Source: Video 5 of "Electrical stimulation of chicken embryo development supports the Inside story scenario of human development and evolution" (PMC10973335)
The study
The author applies brief electrical pulses to the heads of living chicken embryos at about day 3 of incubation (stages HH18-20), films the tissue movements, and compares them with numerical models of the brain vesicles.

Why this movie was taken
It is a mechanical test of the brain wall. A day 3 embryo is cut in one brain vesicle with a scalpel, at the place marked "incision here" at the left edge of the head, and left for 5 min. Paired tungsten electrodes are then brought in, one polarity on each side of the wound, and one pulse of 0.15 V is given for 1 s. Single panel, side view, greyscale, no stain or fluorescent marker. Labels in the first frame: e, eye; map, mandibular primordium; op, otic pit; H, heart. Magnification 4X, total time 40 min; no clock or scale bar is visible in the two frames seen, and the interval between frames of this file is not stated.

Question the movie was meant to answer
How do the wound and its edges behave after the cut, and does their behaviour change after the electrical pulse?

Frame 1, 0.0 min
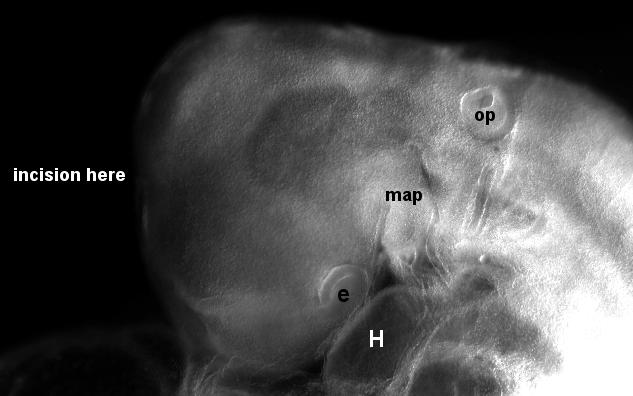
The subject is the head of a day 3 chick embryo, whose brain is still a chain of fluid-filled vesicles. Each vesicle is walled by neuroepithelium, a single pseudostratified layer with its apical side facing the lumen, covered by a little mesenchyme and surface ectoderm. In chick embryos generally, the closed neural tube holds fluid under slight pressure, which keeps the wall stretched and helps the brain enlarge, while apical actomyosin pulls against that stretch.

The cut tests this balance. Opening a vesicle should release fluid and pressure, and the edges will then gape, sag or draw together according to stored tension and active contraction. The later pulse asks whether the wall's cells can be driven to contract, which would probably involve calcium entry and myosin; an unlabelled movie cannot show those steps directly.

At this moment the wall appears intact: the head keeps a smooth, rounded contour past the marked site, probably over the midbrain, with no gap or collapse, as expected of an inflated vesicle. No electrodes are present, so this looks like the baseline before cutting. The otic pit still shows a small opening within its rim, and the eye has a rounded cup and lens, fitting the stated stage. One frame cannot show whether the heart is beating.

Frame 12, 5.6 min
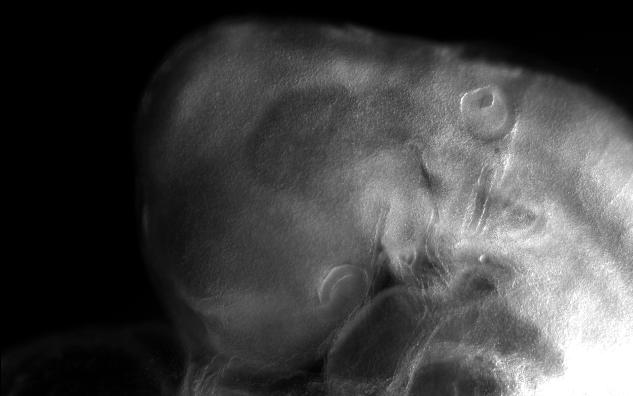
The brain vesicle is still closed at 5.6 min: the wall at the marked site has the same smooth convex outline, with no gap, notch or sagging, and the otic pit, eye and mandibular primordium lie where they did. The cut has apparently not yet been made, so this is the baseline.

The recording holds one unchanging picture until about 5.1 min, so the interval gives two views of the embryo and says nothing about stillness between them. What they share is an inflated vesicle, as expected while fluid pressure pushes out against the wall's own tension. Neither view can separate passive stretch from active actomyosin pull; only the opened wall can begin to do that. A vesicle that had lost fluid would probably look flatter or slacker, and this one does not. The heart cannot be judged yet either, because a single new view does not show a beat.

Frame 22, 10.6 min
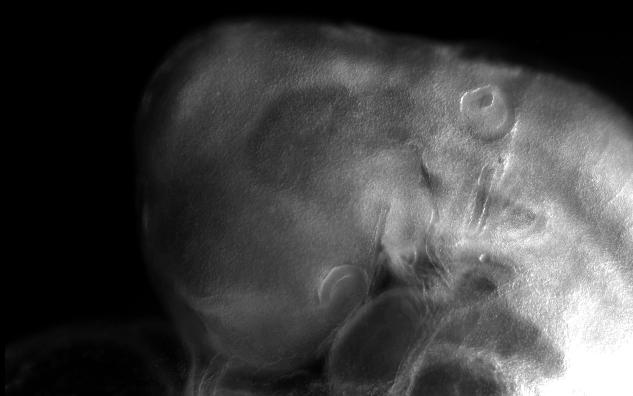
The brain wall is still holding its shape ten minutes in. The vesicle keeps the same convex margin past the marked site, with no gaping, flattening or progressive inward movement, and the otic pit and eye hold their places. The balance between fluid pressure and wall tension is therefore not visibly changing across this run of new pictures, the first that can show stability. No electrodes have appeared, so this steadiness precedes any pulse.

The heart does change. Its chamber beneath the face is sometimes narrower and sometimes rounder, back and forth without a trend, and the soft tissue of the neighbouring arches shifts slightly with it. This fits a beating heart sampled at different phases, so the embryo is probably alive with its circulation working. The brain contour does not follow these shape changes visibly, so later wall movement could be distinguished from heartbeat.

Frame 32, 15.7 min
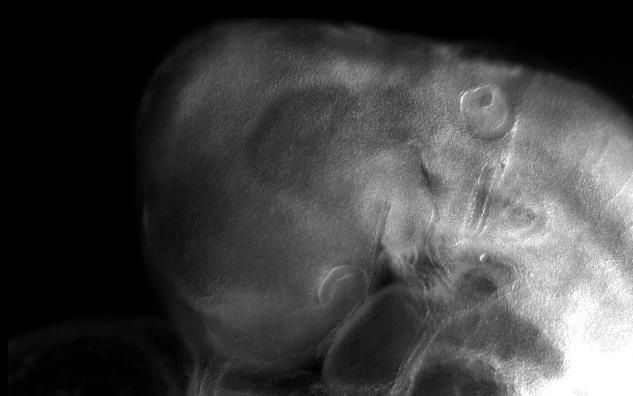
The brain wall stays in mechanical balance for another five minutes. The vesicle keeps its convex margin past the marked site, and the otic pit, eye and pharyngeal arches hold their positions around it, with no gape, slackening or slow drawing-in.

The simplest reading is a wall that is still whole, with outward pressure and its own tension continuing to match. The vesicle's size is steady to within a fraction of a per cent, which would be hard to keep while fluid leaked out. This gives a flat baseline against which the effect of opening the vesicle can be judged, and no electrodes are in view yet.

The heart chamber under the face still changes between fuller and narrower outlines without a trend, again fitting different phases of the beat. The otic pit remains open; its rim shows no closure beyond small differences between frames, as expected if closure takes hours.

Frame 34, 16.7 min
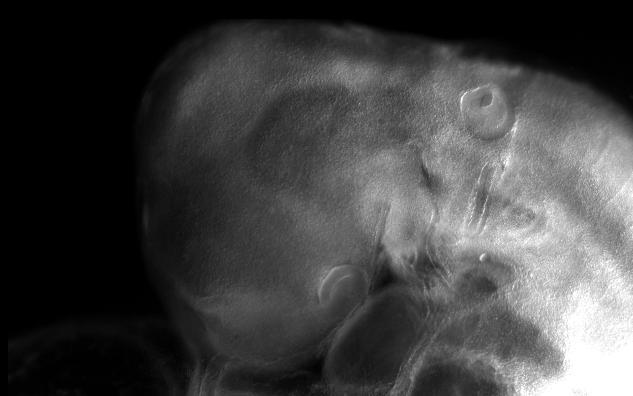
The brain wall does not visibly change over this minute. The vesicle keeps its convex margin at the marked site, with no notch, gaping or slackening, and the otic pit and eye stay in place. No electrodes are in view, so the neuroepithelium is still unstimulated. A steady leak would probably have begun to flatten this margin, so the vesicle is most likely still closed, with pressure and wall tension matched.

The only movement is around the heart. The chamber under the face is slightly narrower at the end of the interval, and the soft tissue of the nearby arches shifts a little with it, no more than in earlier beat-to-beat differences. The heart is therefore probably still beating, and its movement fades before reaching the brain wall.

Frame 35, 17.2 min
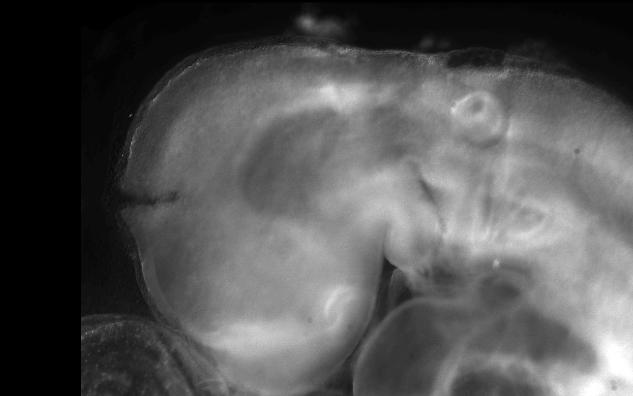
The brain vesicle has now been opened and holds as a partly closed wound. A narrow dark slit runs inward from the marked site, its edges close together, and the margin just beyond it toward the forebrain is flatter than before. The head's position, focus and lighting also changed, so this is a break in the recording: the cut itself and the first recoil are not shown, and how long the wound has been open cannot be told.

The vesicle keeps most of its rounded form, so the neuroepithelium and its covering tissue can largely support themselves after losing some pressure. The narrow gap probably means that escaping fluid relieved the stretch that would pull the edges apart, though active actomyosin contraction or simple elastic recoil could also have drawn them together. No electrodes are visible, so this is the wound's state before the pulse.

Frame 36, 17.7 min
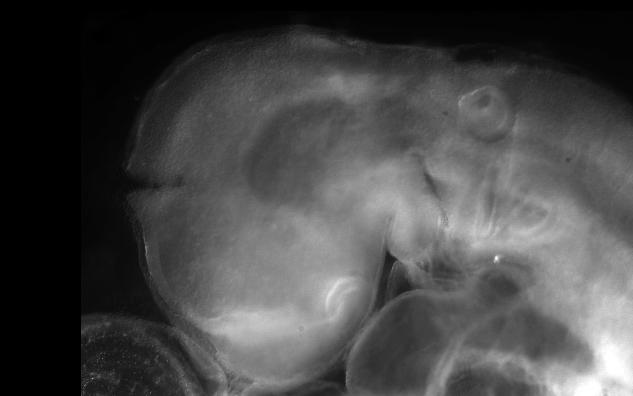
The opened vesicle stays self-supporting and its wound remains a narrow slit, so the wall has neither sealed nor collapsed before the pulse. The slit's mouth is slightly more open at the surface, while its inner part stays thin, with the edges close together. The tissue a little deeper on either side has not moved apart, so this probably reflects surface ectoderm and mesenchyme drawing back under residual tension, although the change of focus could also expose more of the notch.

The head has turned by about 2° as one piece: midbrain, forebrain, otic region and trunk all rotate by the same amount. The roof of the vesicle rises more than the otic pit because it lies farther from the trunk, so its rise is neither refilling with fluid nor active contraction.

The heart chamber reaches slightly closer to the forebrain, within its earlier range, consistent with continued beating. No electrodes are visible, so any movement here would be the wound's unstimulated behaviour or handling.

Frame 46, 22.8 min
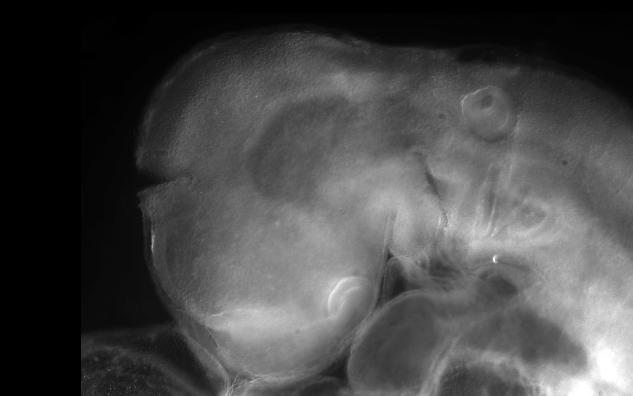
The cut brain wall is slowly gaping and drawing inward without any pulse, since no electrodes are in view. The mouth of the slit opens into a wedge and the lip on the forebrain side becomes a sharp corner, while the inner end stays narrow. Both lips also retreat toward the head's interior, more than the otic pit and lens shift. Much of this happens by about 20 min, then the change slows.

This decelerating opening makes real retraction more likely than the viewing-angle effect suggested earlier, though slight tilt may contribute. Fluid leakage probably lets the vesicle shrink a little, while residual tension in the neuroepithelium and its covering relaxes viscoelastically. Active actomyosin contraction could also pull the lips back; the contour cannot separate these.

The vesicle does not collapse and the wound does not close, so the baseline before the pulse is slow gaping. The heart's outline still varies, consistent with beating.

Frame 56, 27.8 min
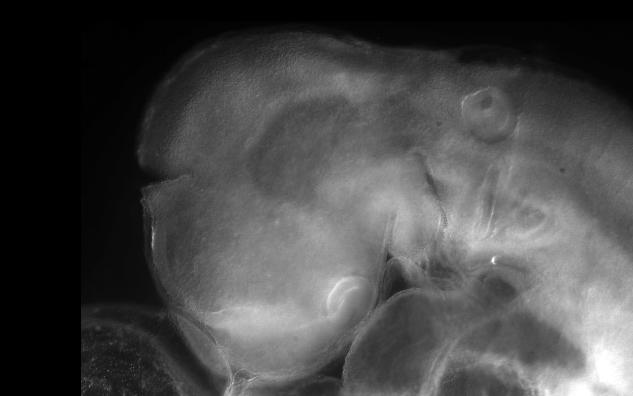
The cut vesicle has stopped gaping and is now slowly drawing in, with no electrodes in view. The forebrain-side lip creeps steadily inward and toward the midbrain-side lip, which also retreats slightly, so the wound's mouth becomes a little narrower. The roof behind the midbrain also sinks slightly, while the otic pit and lens hardly move. The earlier description of the baseline as slow gaping therefore applies only to its first minutes.

This pattern fits a vesicle that continues to lose fluid and shrink, letting its lips settle together as outward pressure falls. Actomyosin contraction around the cut could add to it, as in other embryonic wounds, but the contour cannot show that. The lips have not fused.

The soft tissue beside the forebrain rises gradually and the heart chamber sits slightly closer to the face, so outside pressure or a small tilt could also push the lip. The pulse response must exceed this slow unstimulated drift.

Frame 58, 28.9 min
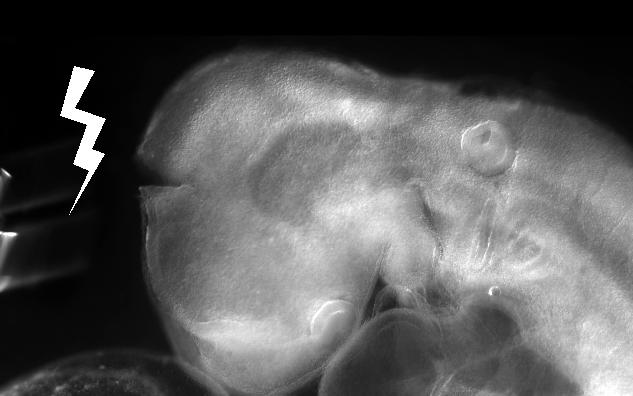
The head unbends as the experiment enters its stimulation phase. When the pulse symbol first appears, the cut vesicle has the same outline and nearly the same gap as before. In the next view, with the electrode pair now just off the wound, the midbrain and forebrain have rotated by about 6° but the otic pit and trunk by only about 1.4°. The head has therefore extended backward by roughly 4–5° on the hindbrain, lifting the forebrain away from the heart. Handling the whole embryo would turn all parts equally, and head and otic region share the same slight foreshortening, so tilt alone is unlikely to explain it.

The wound rides along with this turn. Relative to the midbrain its shape is almost kept: the gap is at most about a tenth wider, and the forebrain-side lip lies slightly deeper. The lips have not contracted shut.

Backward head rotation is what the author reports after pulses in other embryos, so an evoked contraction is plausible. The view also breaks here, however, and the author reports the same movement after handling or blood loss, so the frames cannot assign the cause.

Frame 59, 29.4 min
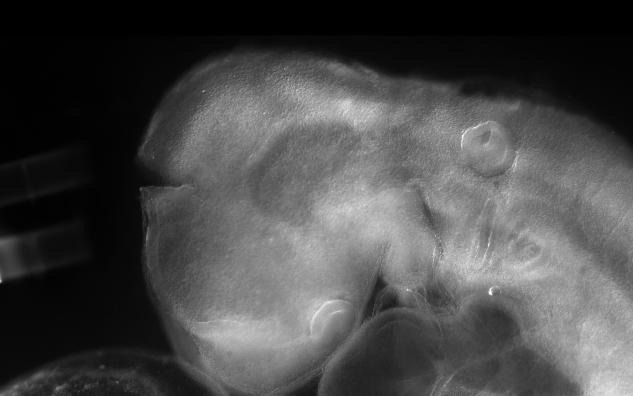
The cut brain wall shows no clear contraction over this half minute, and the head keeps its extended pose without springing back. The midbrain-side lip may lie a trace closer to the forebrain-side lip, but the difference is no larger than the jitter between frames, and the wound's mouth stays an open wedge with a narrow inner end. The otic pit and lens hold still, so the lips can be compared directly from here.

The pulse symbol is gone and the electrode pair remains just off the wound. If current has already passed, its lasting trace would be the backward bend of the head rather than any closure of the lips, which would fit a pull on the tissue between brain and hindbrain more than a local twitch at the cut. This is a guess, because current itself leaves no mark in the frames. A slower response also remains possible: activation of myosin in non-muscle epithelia can shorten tissue over minutes. The vesicle keeps its dome, with no new collapse.

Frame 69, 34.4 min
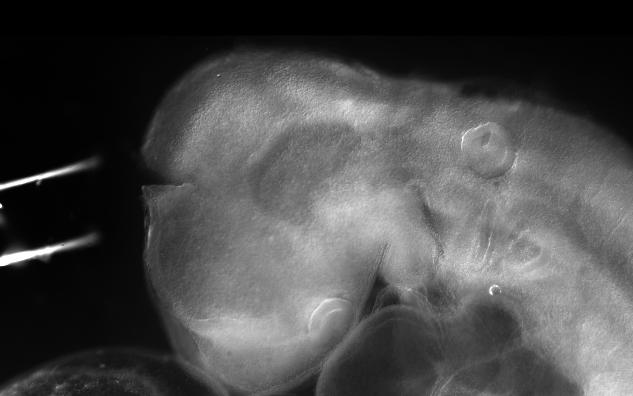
The cut brain wall stays open and nearly still over these five minutes, with no fast contraction. Both lips draw in slightly while the lens edges the opposite way, so the forebrain between them narrows by about 2%, and the forebrain-side lip creeps toward the other by less than a tenth of the mouth's width. This resembles the slow settling before stimulation in direction and rate, so continued fluid loss and viscoelastic relaxation of the neuroepithelium and its covering probably account for it; evoked actomyosin contraction is not needed. The head does not visibly bend further.

The electrodes come into the tissue's focal plane, blur, then sharpen again while the tissue stays equally sharp, so they are being raised and lowered. Their visible tips remain separated from the lips by fluid. The frames do not show when current passes, and a brief response between them could be missed.

The heart has become strikingly still: its walls keep the same outline in frame after frame. If frames are evenly spaced, a beating heart would be caught at varying phases, so it has probably stopped or weakened greatly.

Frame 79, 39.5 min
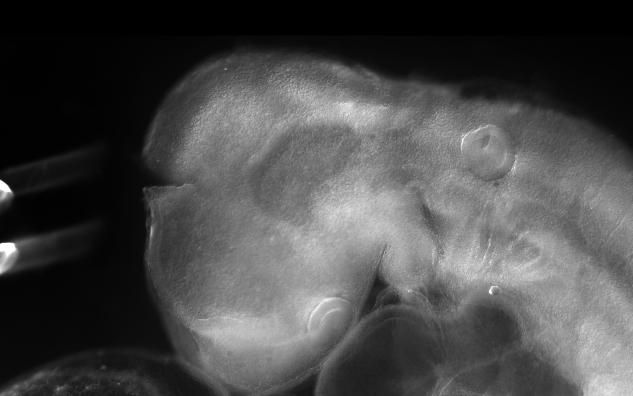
The cut brain wall is approaching a stable open state, with neither evoked closure nor further collapse. Both lips sit a trace farther inward while the lens moves slightly the other way, so the forebrain still narrows, but by only about 1%, roughly half as much as over the preceding five minutes. The mouth of the wound keeps nearly its width and the forebrain-side lip its sharp corner. The settling is therefore fading, probably because fluid pressure has largely dissipated and the neuroepithelium and its covering have relaxed toward a shape they can support.

The electrodes blur, sharpen and blur again, ending well out of the tissue's focal plane, with their tips still clear of the lips. They are still being moved, so these frames do not establish when current reached the wall. Embryonic wounds elsewhere can close by an actomyosin purse-string, as in the chick wing bud (PMC3053312); no such closure has become visible here.

The vesicle keeps its dome, and the heart's outline remains fixed, again suggesting that it has stopped or nearly stopped. Loss of blood pressure could itself let the head tissues slacken and shrink.

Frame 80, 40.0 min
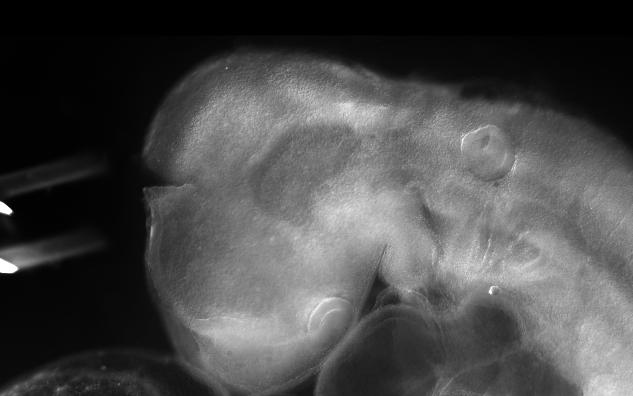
The cut brain wall does not visibly change over this half minute. The forebrain-side lip keeps its sharp corner, the midbrain-side lip keeps its rounded edge, and the wedge between them is just as wide, while the otic pit, lens and heart outline also hold still. The opened vesicle therefore remains a self-supporting shell in which residual tension and tissue stiffness probably balance, with little pressure left to drive further change.

Only the electrode pair moves: both shafts shift together while out of the tissue's focal plane, their ends still separated from the lips by fluid. The neuroepithelium does not follow them, so this is handling and not a tissue response.

With the stated 40 min reached, the wound has gaped and settled but not closed, and the head has remained bent backward since the electrodes appeared. That bend may be the tissue's answer to the pulse, but the moment of current is not visible, so the frames cannot settle whether the wall's cells contracted when stimulated.

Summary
The day 3 chick brain is a chain of connected, fluid-filled vesicles whose neuroepithelium balances internal pressure against passive stretch and probably actomyosin tension. One held picture fills the first 5.1 min; from 5.6 to 16.7 min the intact wall kept its convex contour while the heart's varying outline suggested beating. At 17.2 min, after a break that hides the cut and first recoil, the vesicle was open, with its lips close together. Without electrodes in view, the wound gaped into a wedge until about 22.8 min, the brain vesicles shrinking by 1–2%, then the mouth narrowed slightly by 27.8 min. Fluid loss and viscoelastic relaxation probably explain this, although active contraction could contribute. Between 28.4 and 28.9 min, as the electrodes appeared, the midbrain and forebrain bent backward by about 4–5° relative to the hindbrain, and the gap was at most about a tenth wider. From 29.4 to 40.0 min the head kept this pose, the forebrain narrowed slowly, and the wound stayed open; the heart no longer showed beat-like changes. Because the recording has a held picture and breaks, file times may not be continuous biological time.

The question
The movie answers the question partly. After the cut the lips gape, retract and settle (17.2–27.8 min), without healing shut or collapse of the vesicle. Around the pulse symbol (28.4–28.9 min) the clear change is in the head, which extends backward; the wound opens slightly at most, then resumes its slow settling. The author describes a more rapid and stronger opening after the pulse; these frames support only a small step, hidden in a break. The lips at 29.4 and 40.0 min are much alike, without closure. The moment of current is not visible, and handling or failing circulation could also have bent the head. The author's unstimulated cut embryo forms an elliptical opening that narrows and closes, roughly within an hour if its frames are evenly spaced; the stimulated wound is followed too briefly, in a different view, to say that its healing is blocked. Matched cut embryos with dummy electrodes, filmed without a break, would be needed.

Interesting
1. The brain bends backward while the wound keeps almost its shape. A contraction between brain and hindbrain could do this without pulling on the lips. I am fairly confident of the bend, much less of its cause. Continuous filming through real and sham pulses, with and without blebbistatin, would test it.

2. The heart's outline varies until the electrodes appear and is then nearly fixed to the end. It may have stopped after the pulse, injury or cooling. The author reports backward head movement and brain constriction when the heart weakens or the embryo bleeds, so lost blood pressure rivals direct stimulation as the cause of the bend. I am moderately confident of the stillness; uneven frame timing could mimic it. Fast heart video during the pulse would show which came first.

3. The roof behind the midbrain dips once the vesicle is open. In chick embryos the dorsal hindbrain is easily deformed by lumen pressure (PMC7618324), so fluid loss may let its thin roof sag far from the wound. I am moderately confident of the dip, less of its cause, because the head's pose also changed. Draining and refilling the lumen while measuring pressure would test this.

